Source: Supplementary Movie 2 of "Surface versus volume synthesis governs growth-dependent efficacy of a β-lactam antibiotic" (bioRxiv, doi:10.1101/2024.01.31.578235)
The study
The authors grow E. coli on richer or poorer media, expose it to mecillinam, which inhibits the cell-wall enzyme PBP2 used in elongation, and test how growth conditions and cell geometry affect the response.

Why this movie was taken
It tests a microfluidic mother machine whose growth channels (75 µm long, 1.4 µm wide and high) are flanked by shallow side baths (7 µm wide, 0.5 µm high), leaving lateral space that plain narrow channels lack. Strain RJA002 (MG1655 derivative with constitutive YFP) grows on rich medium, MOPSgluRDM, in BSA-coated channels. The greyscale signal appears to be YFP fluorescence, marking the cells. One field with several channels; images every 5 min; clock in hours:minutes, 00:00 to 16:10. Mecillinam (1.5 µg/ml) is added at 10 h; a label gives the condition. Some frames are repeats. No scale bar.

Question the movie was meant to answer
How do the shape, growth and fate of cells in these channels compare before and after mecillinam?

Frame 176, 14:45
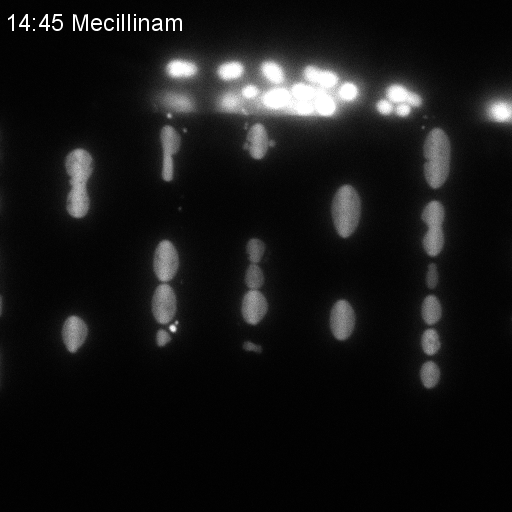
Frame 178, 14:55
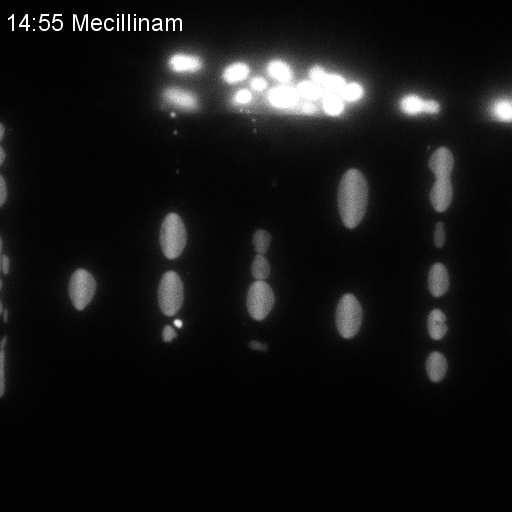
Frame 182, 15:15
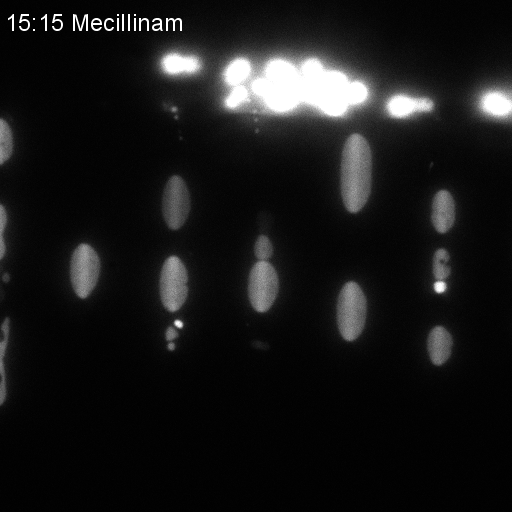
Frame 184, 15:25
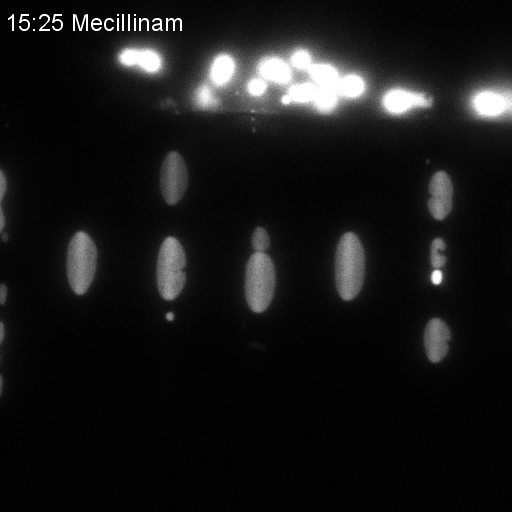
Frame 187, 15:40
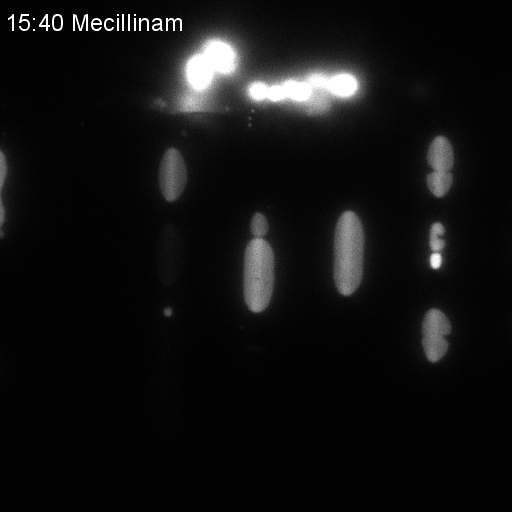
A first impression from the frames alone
Long-lived, non-growing state after partial cytoplasm loss. Seen: some cells lose part of their YFP within one or two 5-minute frames, then hold a stable intermediate brightness and a smooth outline for tens of minutes to an hour or more. They do not enlarge, while intact cells in the same or nearby channels gain roughly 15-25% in area per 10 minutes. The cap cell and the dimmed ovoid still hold their shape and YFP at 16:10, although the notes say no channel cell keeps bright YFP by 16:30. Established knowledge: beta-lactam lysis is usually described as a rapid burst, sometimes after bulging. Inference: a limited breach may reseal, leaving a closed cell without turgor, membrane potential or metabolites, so growth stops without bursting. Growth arrest, by removing enlargement as a driver of failure, might also delay lysis. Whether these cells are dead or could recover is unknown, and arrest could precede the leak.

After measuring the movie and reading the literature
Some dying bacteria dim halfway, then stall
In one movie, five tracked mecillinam-treated E. coli cells suddenly lost roughly 40-50% of their fluorescence and did not grow afterwards, and three of them then stayed almost unchanged for about 70-90 minutes before disappearing, although other dying cells emptied within minutes.

Bacteria treated with mecillinam on rich medium swell into the side baths and die, which the paper calls rapid lysis. Most dying cells I inspected fit that. A few do not.

I followed five dim cells. Four had a traced onset, and all four dimmed abruptly between two frames. None of the five gained area after its first dim frame. Three kept a nearly stable level for about 70 to 90 minutes; one held for about 15-20 minutes and then faded; one was empty within 10 minutes. The clearest is the mouthward ovoid of the second full channel. It enlarged until 15:05; by 15:10 its core had fallen from 128 to 73 and its total by 38%. It shrank about 15%, stayed flat until 16:20, and was gone at 16:30. In the third channel two touching cells dimmed together and then parted ways, one fading and one lasting to 16:10 on a bright cell that kept growing.

This is a minority fate. About eleven other dying cells mostly emptied in one to three frames, and more vanished between frames. Dimness alone also does not mean arrest: one dim cell, whose onset I could not trace, grew about 50% in 25 minutes.

For the two second-channel ovoids, sharp edges and an unchanged transverse profile exclude defocus and flattening. These checks were not run on the other three.

The cause is untested. Arrest at the step suggests lost turgor or energy, and a flat plateau means YFP was not escaping. Partial leakage followed by closure is the best fit, but closure was not seen. The alternative is that ions leaked and YFP was dimmed by the pH 6.5 medium without being lost; eYFP in E. coli is sensitive to pH. One event favours it: a large first step left no haze, though smaller later losses did. Against it, haze can clear within a frame, emptying cells pass through similar levels, one with proven release, and the census has no separate half-level peak.

No repeat was found in two other movies measured, a weak test because of few late cells and saturation. The fourth movie has no fluorescence.

The paper's Figure 5 and the supplement passages read do not report it. The nearest paper opened describes a defensin: growth stops, periplasmic GFP falls 10-20% abruptly, then leaks slowly. What is left as new is a long, near-flat pause under a β-lactam, in three cells of one movie. Whether those cells were dead is unknown.

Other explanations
B. Ion leak with YFP quenching, about 30%. For: medium is pH 6.5; eYFP in E. coli is pH-dependent; profile scales uniformly in 2 of 2 cells; 1 of 1 informative event: c2-lower's large step left dead-end haze 0.17, below 0.78 before it, while its later losses left 1.38 and 1.99. Against: haze can clear within one frame (1.99→0.26); ratios of about 0.37-0.6 also occur in cells that are emptying, one with proven release, so a similar ratio does not point to quenching; the ratio for the c3 pair changes with method; the census shows no separate half-level peak; YFP variant not named in the text read. Uniform scaling also fits leakage.
C. Defocus, flattening, illumination: excluded for the 2 c2 ovoids; not tested cell by cell for the other 3. Bleaching: the c2 plateau bounds it to a few per cent in 70 min.
D. Continuous leak: against in c2 upper and cap; fits the c3 partner late and perhaps c5 late.
E. Arrest well before dimming: against in both c2 ovoids, which enlarged up to the last bright frame; order within 5 min unknown.
F. Naturally dim cells: possible for c5 (onset untraced) and for the growing dim c3 cell.

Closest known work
Nearest: PMC8880245 (opened, passages). E. coli exporting GFP to the periplasm, under defensin AvBD103b: growth halts, GFP drops 10-20% in 12-24 s, then leaks slowly; described as transient permeabilisation. Same: abrupt partial loss and a slow phase in a non-growing cell. Left as new: a β-lactam, cytoplasmic signal, a larger step, and in 3 cells a near-flat 70-90 min plateau before loss.
PMC8372035 (opened, passages): β-lactam bulging in seconds, swelling in minutes, explosive lysis, plus a solute-outflow model. Same: single-cell β-lactam lysis. Differs: no stable half-bright state in the passages read.
PMC3009963 (opened, passages): YFP lost by acidification in dying plant cells, recoverable at pH 7.
PMC7302705 (opened, passages): eYFP intensity follows cytoplasmic pH in E. coli.
PMC6338858 (abstract only): LL-37 rigidifies the cytoplasm; growth never recovers.
PMC10333910, PMC7082316 (search listing only): β-lactam lysis and filamentation.

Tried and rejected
For the 2 c2 ovoids: defocus, flattening, illumination and (c2 upper) bleaching and continuous leak were tested and rejected. A fixed half level as evidence for quenching was rejected: the census is populated at 0.64-0.80 of the frame median with no separate peak, and repeated counts come from a few cells; emptying cells give similar ratios; the c3 ratio is method-dependent. 'Dim cells never grow' was rejected as a general rule: one dim c3 cell grew about 50% in 25 min. 'Most dying cells plateau' was rejected: about 11 others mostly did not. Release haze gave one suggestive event; the bottom-cell losses in c4 and c5 changed haze too little to inform.

